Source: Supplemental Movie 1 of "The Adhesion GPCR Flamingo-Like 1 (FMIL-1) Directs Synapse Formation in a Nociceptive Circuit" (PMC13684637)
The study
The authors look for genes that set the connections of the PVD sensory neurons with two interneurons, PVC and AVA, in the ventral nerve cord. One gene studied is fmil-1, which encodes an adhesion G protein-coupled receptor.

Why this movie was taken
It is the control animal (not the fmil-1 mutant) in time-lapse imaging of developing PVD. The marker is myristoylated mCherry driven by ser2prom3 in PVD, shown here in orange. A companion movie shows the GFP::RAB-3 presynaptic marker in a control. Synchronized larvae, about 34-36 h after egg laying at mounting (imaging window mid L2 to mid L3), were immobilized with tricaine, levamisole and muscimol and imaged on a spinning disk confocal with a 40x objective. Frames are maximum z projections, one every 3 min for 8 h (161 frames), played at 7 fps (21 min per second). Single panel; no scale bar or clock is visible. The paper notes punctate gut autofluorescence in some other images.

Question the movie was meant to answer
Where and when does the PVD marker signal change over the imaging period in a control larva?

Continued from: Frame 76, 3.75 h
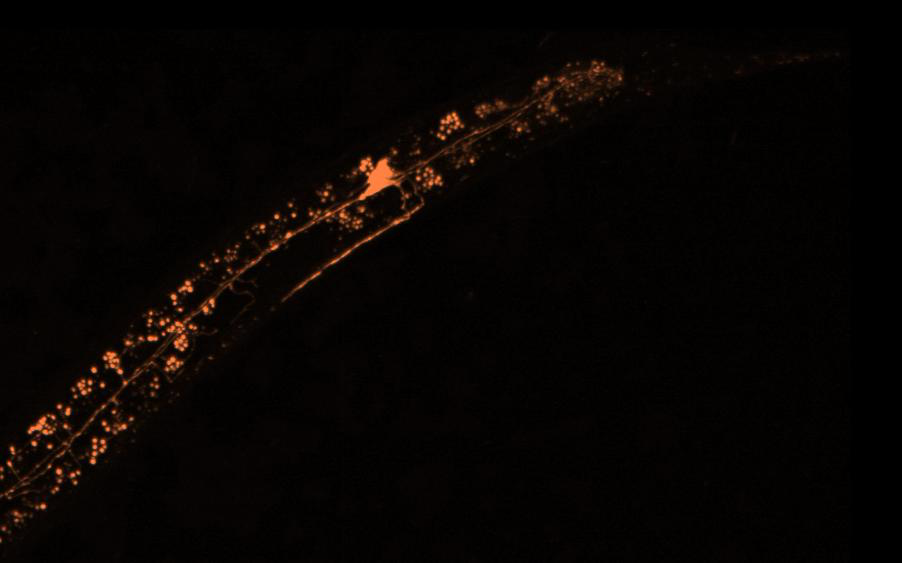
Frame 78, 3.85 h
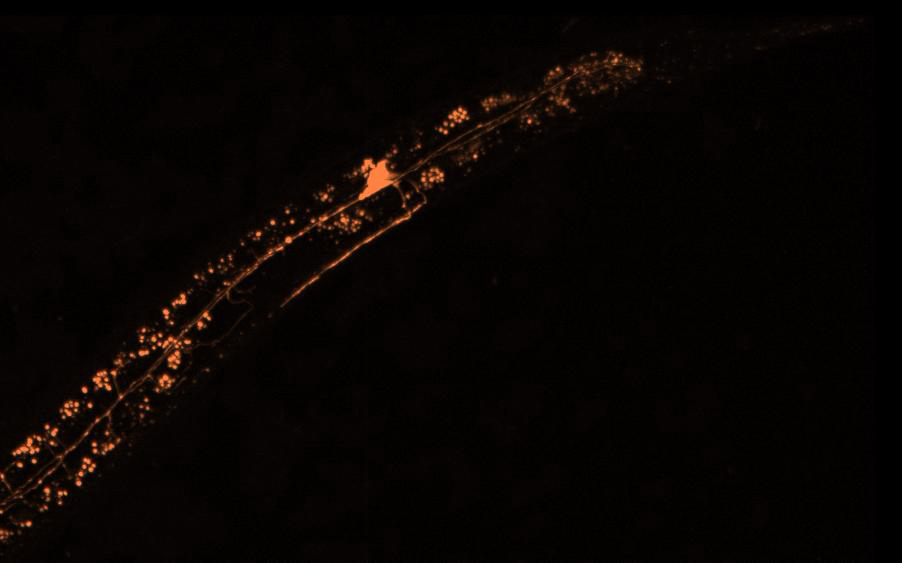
PVD's secondary dendrites keep elongating, and two neighbours now appear to meet. The ventral branch ahead of the soma had already turned to run along the body. Over six minutes its faint tip advances forward, while the next branch ahead reaches back, so by 3.85 h a thin, nearly continuous arc joins them. The turn along the body resembles the start of tertiary branching, the next step toward a menorah. Contact is not certain, because a projection can make branches at different depths look joined. In other work, PVD tertiary dendrites that touch usually retract, which keeps their fields separate [PMC6605669]; no retraction is visible here yet.

The larva also lengthens slightly: relative to the soma, the gut's end moves tailward and mid-body tissue forward, probably as body-wall muscle relaxes. That stretch cannot by itself close the gap between the branches, so outgrowth is the better explanation. The axon's front end in the cord shows no clear advance.

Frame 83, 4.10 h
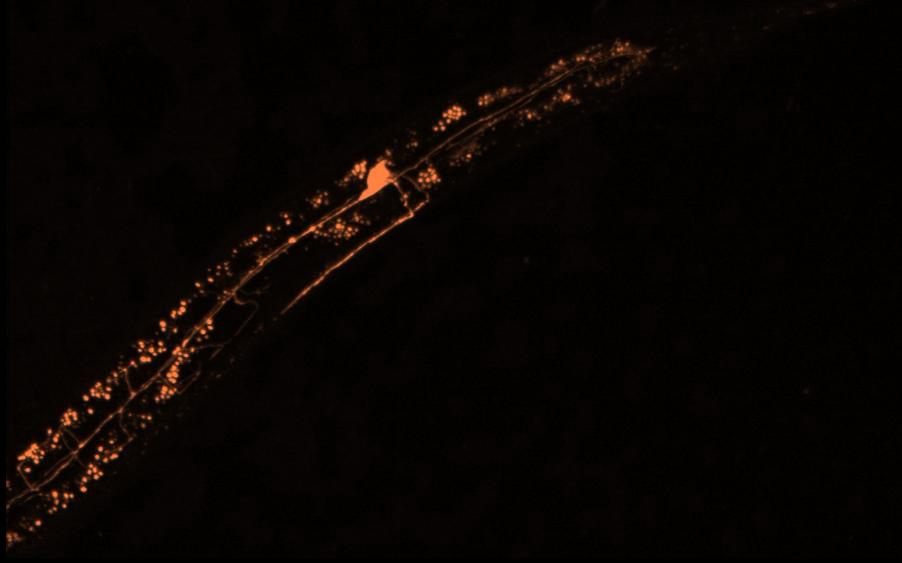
PVD makes and then loses a dendrite join within this interval. The thin arc between the two ventral neighbours stays continuous through 4.05 h, then a gap opens in it by 4.10 h, after only about 10-15 minutes. The branch nearer the soma now ends short of the break. The neighbour ahead ends in a sharp corner with a short tail, so it either turned at the meeting point or kept the last stretch of the arc. Prompt parting after touching fits contact-triggered retraction, as described for PVD tertiary dendrites [PMC6605669]. A shift in depth could also hide a thin bridge, and branches of the left and right PVDs could overlap in projection.

Just ahead of them, another fine process running along the body beside a granule cluster becomes easier to follow, consistent with a secondary branch turning into a tertiary. Dorsal branches farther forward also stand out, one with a clear bend, but the granules shift and more anterior tissue enters view, so part of this is improved visibility. No complete menorahs are evident.

The axon holds its path and its front end keeps its position relative to the soma, so growth in the cord is slow or paused while the dendrites branch.

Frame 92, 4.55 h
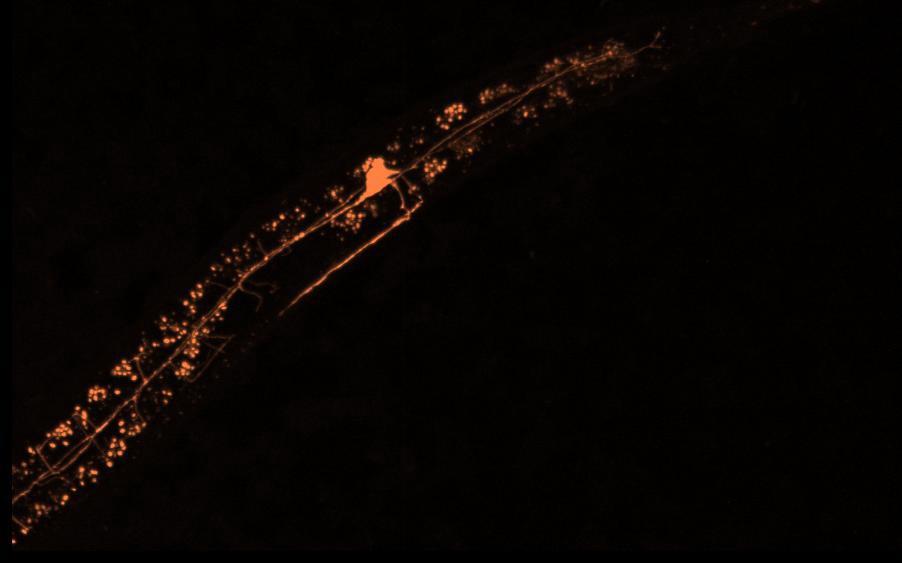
PVD's ventral neighbours stay apart, which fits contact-dependent self-avoidance. The gap that had opened by 4.10 h widens by 4.20 h, and the branch nearer the soma remains a shorter hook through 4.55 h. In other work, this repulsion involves UNC-6/netrin with UNC-40/DCC and UNC-5 [PMC6605669]. Growth continues close by: the sister sprout beside the hook's base lengthens ventrally by about 4.20 h, so the same site retracts one branch while extending another.

The branch ahead keeps its sharp corner and redirects its growth. A gap still separates it from the fine process running forward along the body at 4.45 h, and the two appear joined from 4.50 h, like a secondary-to-tertiary turn.

The posterior primary dendrite also advances, emerging beyond the gut's end and forking near its tip. Mid-body tissue and the hind gut both draw toward the soma, so the larva is shortening slightly; stretch cannot explain this advance. The axon's front end barely moves. No complete menorahs are evident.

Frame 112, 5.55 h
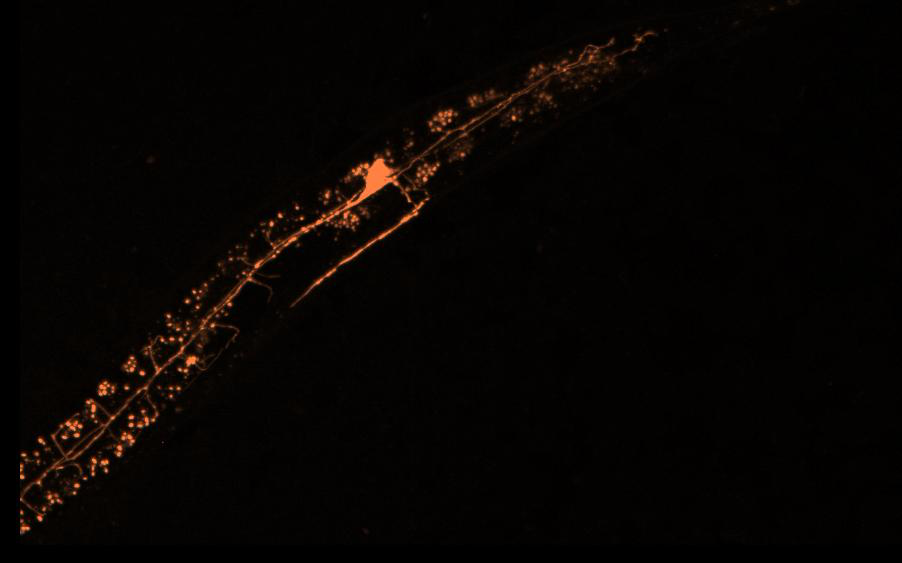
PVD is now refining its arbor by bending and joining secondary dendrites. Farthest forward on the dorsal side, two secondary branches end the interval linked by a thin strand parallel to the primary dendrite, as expected of tertiary growth, though overlap in projection could mimic the join. A dorsal branch just ahead of the soma changes from a straight spur to a hook by about 5.05 h.

The ventral corner holds for most of the hour, supporting a secondary-to-tertiary turn, but the link beyond it thins by 5.55 h. Its neighbour nearer the soma keeps two slender tips, one with a reduced hook, and the gap between neighbours stays open, consistent with lasting self-avoidance. No complete menorahs are evident.

The posterior arbor also changes. The forked tip beyond the hind gut loses its fainter prong by about 5.35 h while the other prong lasts. Beside the gut's end a wavy second process shows as a short loop by about 5.0 h and then lengthens tailward, so growth of the partner PVD's dendrite, or of a branch, is likely; a roll may add to its visibility. The axon's front end shifts slightly toward the soma, mostly early in the interval, as mid-body tissue does too; this is body shortening, not clear axon retraction.

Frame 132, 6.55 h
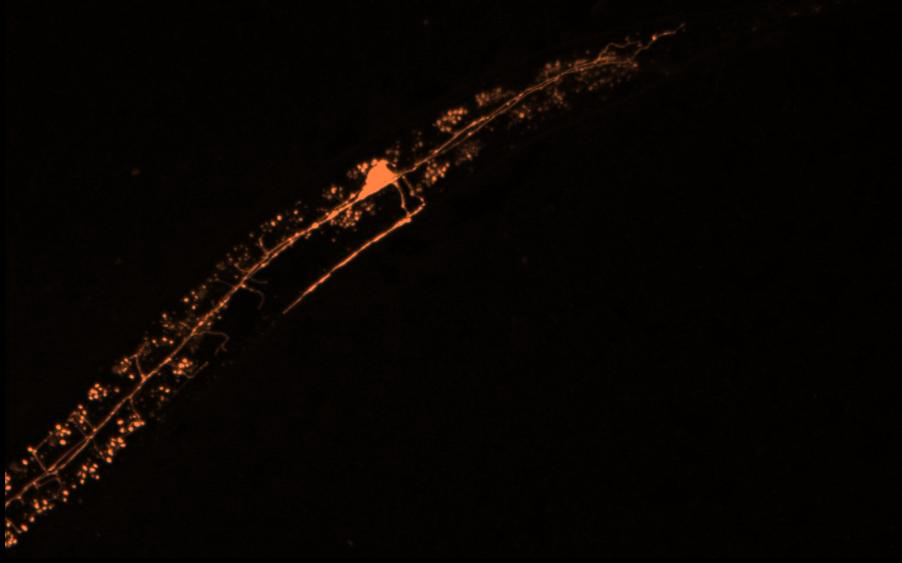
PVD now loses a join it had made: remodeling continues by separation as well as growth. The link between the sharp ventral corner and the forward-running process, thin at 5.55 h, opens between 5.60 and 5.75 h, leaving a short, bent hook and a separate strand through 6.55 h. The join had lasted about an hour, far longer than the first neighbours' contact. If contact-dependent retraction broke it, that response was late; ordinary pruning, or a change in depth hiding a thin bridge, is also possible. My reading of that corner as a lasting secondary-to-tertiary turn now looks too firm. The hook nearer the soma stays short, and no complete menorahs are evident.

At the rear, the free end of the wavy posterior process closes much of its distance to a bright bead on the primary dendrite beyond the gut. Both lie in the same stretch of body, so this favours growth over body movement.

The larva lengthens early in the interval: the hind gut and the posterior dendrite tips move tailward and anterior branches forward relative to the soma. This explains most of the apparent primary dendrite advance and the axon front's small shift, so neither shows clear growth. The two strands descending from the soma region still enter the ventral cord at different points, in keeping with left and right PVD axons.

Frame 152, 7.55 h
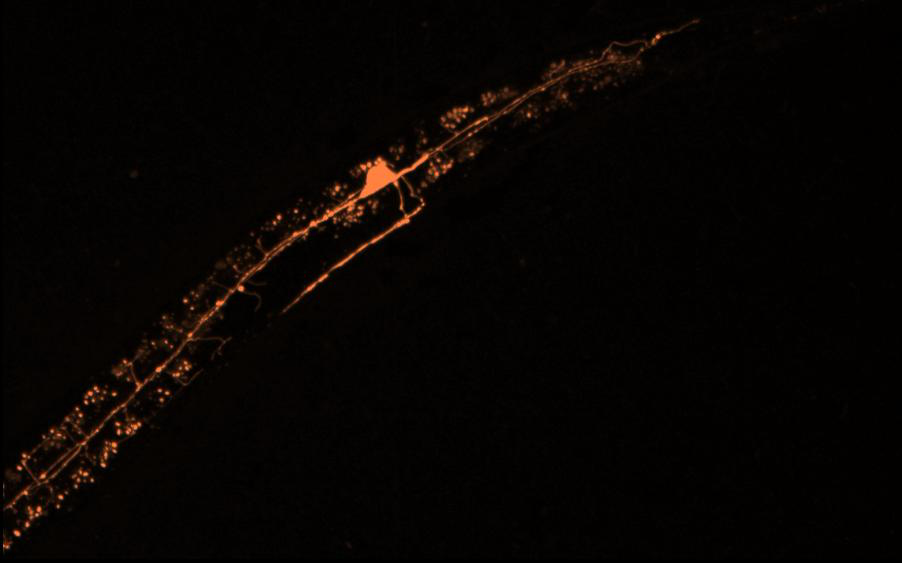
PVD's primary dendrites change calibre late in this interval. The posterior primary swells first beside the soma at 7.35 h, and within about three minutes the swelling extends well along its first part; a bead appears at the base of the ventral hook by about 7.45 h, and by 7.55 h several bright beads punctuate the anterior primary. Nearby gut granules do not brighten. Membrane is therefore probably being redistributed locally, either as cargo moving out to the arbor or as muscle contraction squeezes the neurite. Beading can also be an early sign of stress after hours of immobilization and illumination; the dendrite is still continuous, so there is no sign of degeneration.

Behind the gut's end, the wavy process reaches the primary dendrite just ahead of its bright bead at about 6.95-7.15 h, and the two now enclose a loop. This could be a true contact or the left and right PVD dendrites overlapping in projection; no retraction follows by 7.55 h.

The ventral hooks stay short and separate, supporting lasting self-avoidance. The hook farther forward looks forked at its tip by 7.55 h, possibly renewed branching. Several side branches look fainter, perhaps through a slight roll, and no complete menorahs are evident.

The posterior dendrite tip moves tailward more than the bead just behind it, suggesting modest growth plus straightening. The axon's front end stays put in the cord.

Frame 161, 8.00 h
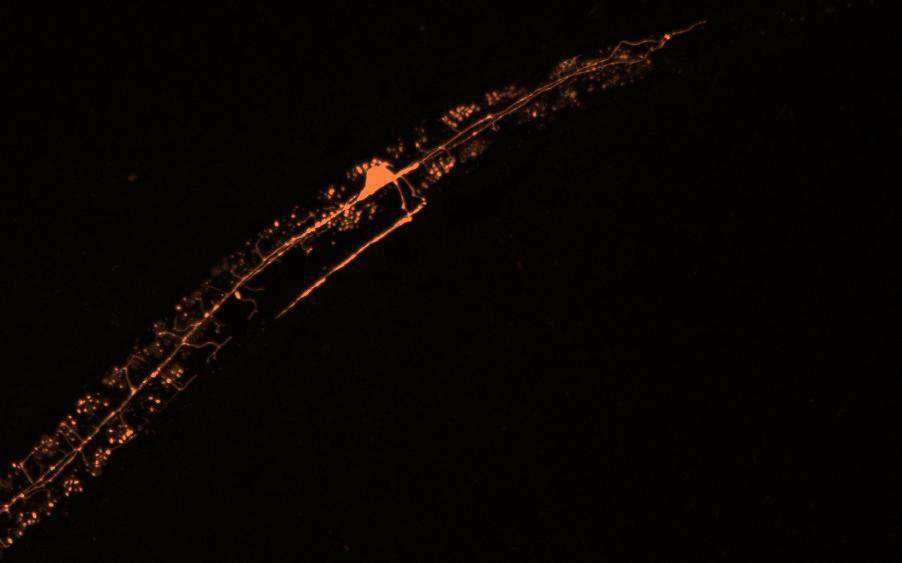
PVD is still redistributing membrane and branching rather than degenerating. The swollen first stretch of its posterior primary dendrite persists to 7.80 h, collapses within about three minutes, and a shorter swelling forms again beside the soma by 8.00 h. Several beads on the anterior primary become less prominent while the dendrite stays continuous. Swelling that comes and goes favours transient movement of membrane, or squeezing of the neurite, over progressive stress damage. The bead at the base of the ventral hook elongates into the branch by 7.80 h, perhaps delivering membrane to it.

A short ventral spur emerges just ahead of the soma, and small dorsal side branches nearby become longer or clearer. Some are probably new secondary dendrites, though a slight roll may add visibility. The forked ventral branch and the posterior loop persist, but no complete menorahs are evident.

The posterior tip and the bead behind it now move tailward together, weakening my earlier suggestion of tip growth. The axon's front end shifts forward only as much as the branches near it, so body extension explains it; PVD ends the movie with its arbor still developing and its cord axon nearly stationary.

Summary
PVD is a left-right pair of harsh-touch neurons whose dendrites spread along the flank and whose axons run in the ventral nerve cord. Until about 0.8 h, gut autofluorescence dominates, with only faint soma candidates and a beaded ventral line. From about 0.95 h the soma accumulates mCherry as ser2prom3 output rises, saturating the display by about 2.0 h. The anterior primary dendrite becomes visible from 1.15 h, the cord axon brightens from about 1.6 h, and the posterior dendrite and the arc to the cord appear from about 1.95 h, probably because existing membrane fills with marker. Between 3.05 and 3.85 h a ventral secondary dendrite grows, turns forward and appears to meet its neighbour; the join opens by 4.10 h. A second join forms at about 4.50 h and opens at 5.60-5.75 h. Behind the gut's end a wavy process lengthens from about 5.0 h and meets the posterior primary by 6.95-7.15 h. Several branches bend as if starting tertiaries, but no complete menorah is recognizable. A posterior swelling from 7.35 h collapses at about 7.85 h and partly returns. The axon's front end hardly advances through incompletely suppressed body movements.

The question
Signal rises first in the soma (from about 0.95 h), then in the anterior dendrite (1.15-1.80 h) and cord axon (from about 1.6 h), and in the posterior dendrite and descending arc (about 1.95-2.75 h). Secondary branches change most from about 3.05 h onward. Comparing 0.80, 4.10 and 8.00 h shows this: the faint patch becomes a bright soma with an arbor and cord axon, while the axon's front end stays near mid-body. The movie answers clearly where signal appears and in what visible order, but only partly when structures form: weak reporter hides early growth, the soma saturates, and projection merges left and right cells, with only one soma resolved. The anterior body lies outside view, and a membrane marker cannot show when synapses form.

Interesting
The cord axon stays nearly stationary after labelling while dendrites branch. The companion RAB-3 control matches this larva frame for frame: puncta line the rear of the cord by about 1.05 h, before mCherry clearly outlines the axon, and are detectable almost to its front by about 2.1 h. So the axon was in the cord before this marker showed it; whether it then paused, reached its target or was slowed by immobilization is unknown. I am fairly sure of the position, unsure of the cause. An earlier PVD marker and labelled AVA/PVC would test this, with length measured relative to body landmarks.

Two apparent dendrite contacts open again, the first after about 10-15 minutes, the second after about an hour, while a posterior contact lasts to the end. The first fits prompt self-avoidance; the others may be different-cell contacts or overlap in projection. Confidence is moderate to low. Full z-stacks, separately coloured left and right PVDs, and unc-40 or unc-6 mutants could distinguish these.

Late swellings and beads come and go without visible breaks. They could be membrane delivery to growing branches, muscle squeezing or reversible stress. Confidence in the shape change is moderate. Fast imaging of vesicle and microtubule markers, with lower light and briefer anaesthesia, would test this.

